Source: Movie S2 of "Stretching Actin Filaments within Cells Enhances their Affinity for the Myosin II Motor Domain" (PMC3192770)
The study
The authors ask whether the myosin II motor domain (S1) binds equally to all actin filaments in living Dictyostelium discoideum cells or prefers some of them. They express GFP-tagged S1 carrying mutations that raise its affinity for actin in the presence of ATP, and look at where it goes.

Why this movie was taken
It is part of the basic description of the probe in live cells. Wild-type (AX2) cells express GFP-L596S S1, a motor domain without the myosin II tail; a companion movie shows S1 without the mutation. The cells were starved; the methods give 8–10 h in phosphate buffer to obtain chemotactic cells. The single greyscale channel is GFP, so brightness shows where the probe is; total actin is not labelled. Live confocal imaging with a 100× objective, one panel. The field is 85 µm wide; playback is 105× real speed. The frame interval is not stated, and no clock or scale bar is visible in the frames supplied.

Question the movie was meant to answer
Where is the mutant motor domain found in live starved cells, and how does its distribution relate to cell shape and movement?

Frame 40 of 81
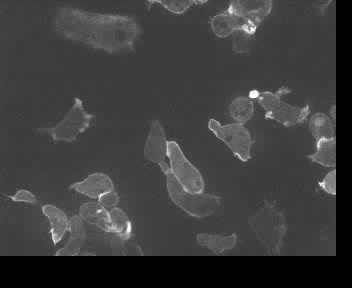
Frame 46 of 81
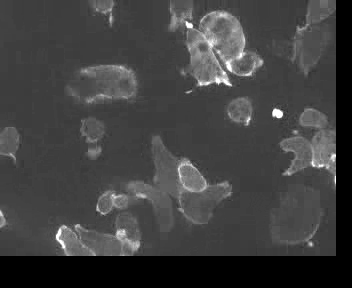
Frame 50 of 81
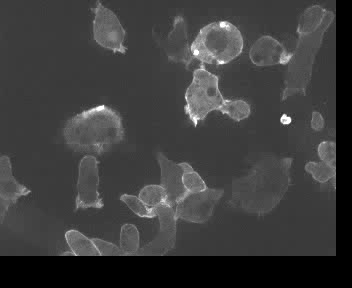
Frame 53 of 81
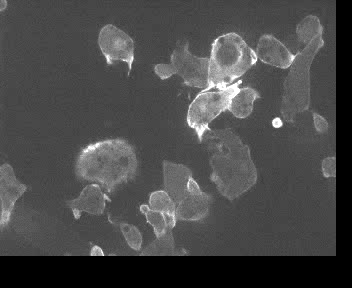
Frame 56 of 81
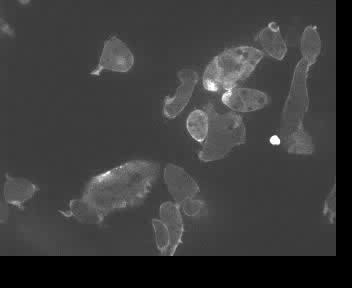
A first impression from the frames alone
A bright cell shrinks steadily between dim neighbours and disappears. Seen: this cell is elongated in frames 37-40, oval by 44-46, smaller in each sheet at 49, 50 and 51, and a tiny teardrop at 53. By 55 only an irregular brighter patch marks the place between the dim cells, and by 56 no outline is left. Its cortical line stays sharp while the outline shrinks, so simple defocus of an unchanged cell fits poorly. The earlier notes recorded the rounding (46) but never followed the loss. Inference: neighbours squeeze it up and out of the optical section, so the plane cuts an ever smaller cap, or less likely a neighbour engulfs it. Established: aggregating amoebae climb over one another, and Dictyostelium can cannibalise cells in the sexual cycle.

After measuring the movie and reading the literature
A crawling cell leaves the focal plane
In one case, a bright amoeba wedged between dim neighbours shrinks to nothing in the image over a few minutes, most likely because it rises out of the thin optical slice; depth was not recorded, so this is inferred, and other cells in the film shrink in a similar way.

What is missing comes first: there is no z-stack, so where the cell went cannot be tested in this movie, and this is one event.

The observation itself is real. One bright cell between two dim neighbours can be followed in every frame from 33 to 53. Its outline falls from about 60 µm2 at frames 39-40 to 31.5 at 46, 21 at 50 and 7.5 at 53, and then no closed outline remains. There is a pause at 46-48, so it is not steady. The cortical line stays sharp. The frame interval is not stated; it is about 15 s by inference from movie S4 and Fig S4, giving some three and a half minutes. The rest of the field keeps its focus while the cell shrinks.

The most economical cause is that the cell rounds up and lifts, so a thin slice meets a smaller and smaller cap. A second bright cell in the same movie shrinks from 60 to 22.8 µm2 over frames 11-19 with no sharp neighbour touching it. That weakens the need for squeezing, but only by one hand-picked cell; faint haze touches it in some frames, and its regrowth coincides with dim cells arriving and is badly outlined. One cell in S1 also shrinks, though its apparent regrowth may be another cell. I tried to count such events automatically; the census missed the known one and is discarded.

Just after the bright cell goes, the lower dim neighbour shrinks too, from 63 to 16 µm2 over frames 52-56, and at 57 a bright round cell is in the plane beside it. It could be the first cell coming down on the far side, the neighbour itself, or another cell. Brightness does not decide: it matches at 57-58 but is too high at 59-62. Climbing over is therefore a guess, not a finding.

Engulfment is less likely. No bright body is seen in either neighbour at 51-55 by a measurement that does find a bright inclusion elsewhere, although the left cell's box exceeds the limit at 50 and 60-61, probably from adjacent edges. The bright hook at 54 lasts one frame. A body above the plane would be missed. In the known amoeba-eating case, fragments are visible.

The paper uses the movie for cortical localisation of the probe; the passages and figures seen do not mention this. Starved cells hold glass about ten times less firmly. This is an ordinary event, correctly noticed, whose cause the movie cannot show.

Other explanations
Squeezed up and out by neighbours (first reader): about 20%, not mutually exclusive with lifting. For: B lies between two cells. Against: one cell shrinks with no in-plane neighbour touching. Not tested by force or depth.
Engulfment by a neighbour: about 7%. For: cup-like hook at 54; D brightens relative to A from about 0.5 to 1.0 just as B goes, which light from B above or inside D could also give. Against: no bright inclusion inside the left cell at 51-59 (max/median 1.16-1.65) or in D at 50-55 (1.33-1.79), where the same kind of measurement finds an inclusion elsewhere at 195 over 25. Exceptions: 4.1 at frame 50 and 2.2-2.3 at 60-61 in the left cell's box; the boxes are placed by hand and sit near neighbours' bright edges, so these are probably contamination, not shown to be. An engulfed cell above the plane would be missed.
Focus drift: 3%. Against; for: the softer frame 56, after B is gone.
Cell swap or sideways slip: 3%; tracking is continuous. Lysis or true volume loss: 5%; volume was not measured.
Identity of E: B 35%, D 35%, another cell 30%. B's colour matches at 57-58 but not at 59-62, and D was at 1.6 when last seen.

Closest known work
Nearest opened: PMC4172474. Same: substratum adhesion of wild-type (AX3) cells falls about tenfold by 6 h of development, so starved cells can readily leave glass. Differs: forces on cells, no optical sections, no cell-over-cell movement, different strain.
PMC1790701 (opened). Same: a D. discoideum cell vanishes within 2-3 min of contact. Differs: eaten by another species, D. caveatum, with GFP fragments visible in phagosomes.
PMC9179490 and PMC9197732 (opened): no matching passage for cells riding over others. PMC7213982 (abstract only): contact following, nothing vertical.
What is left as new: at most one unproven instance of neighbouring cells leaving the plane in turn. I found no open paper that tracks this, but cells climbing over each other in aggregation is established knowledge.

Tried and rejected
Fixed-fraction radial outlines leaked into dim neighbours. A fixed haze box beside D gave no trend: 1.7, 2.6, 1.9 at 54-56, no higher than 4-6 earlier, which goes against the glow; it is seen only in smoothed maps. Automatic census of contact-free cells: only 2 cell-sized tracks in S2 and 0 in S1, and it missed the known cell at 11-19, so it fails its own positive control. Both S2 tracks (frames 3-8 and 34-39) shrank at least 2x, but the objects are dim or unclear and are not counted. Regrowth areas at 20-22 rejected for leakage. D/A brightness rise is not used as proof of overlap because the sampling points moved. Literature searches for cells riding over each other found no direct match.

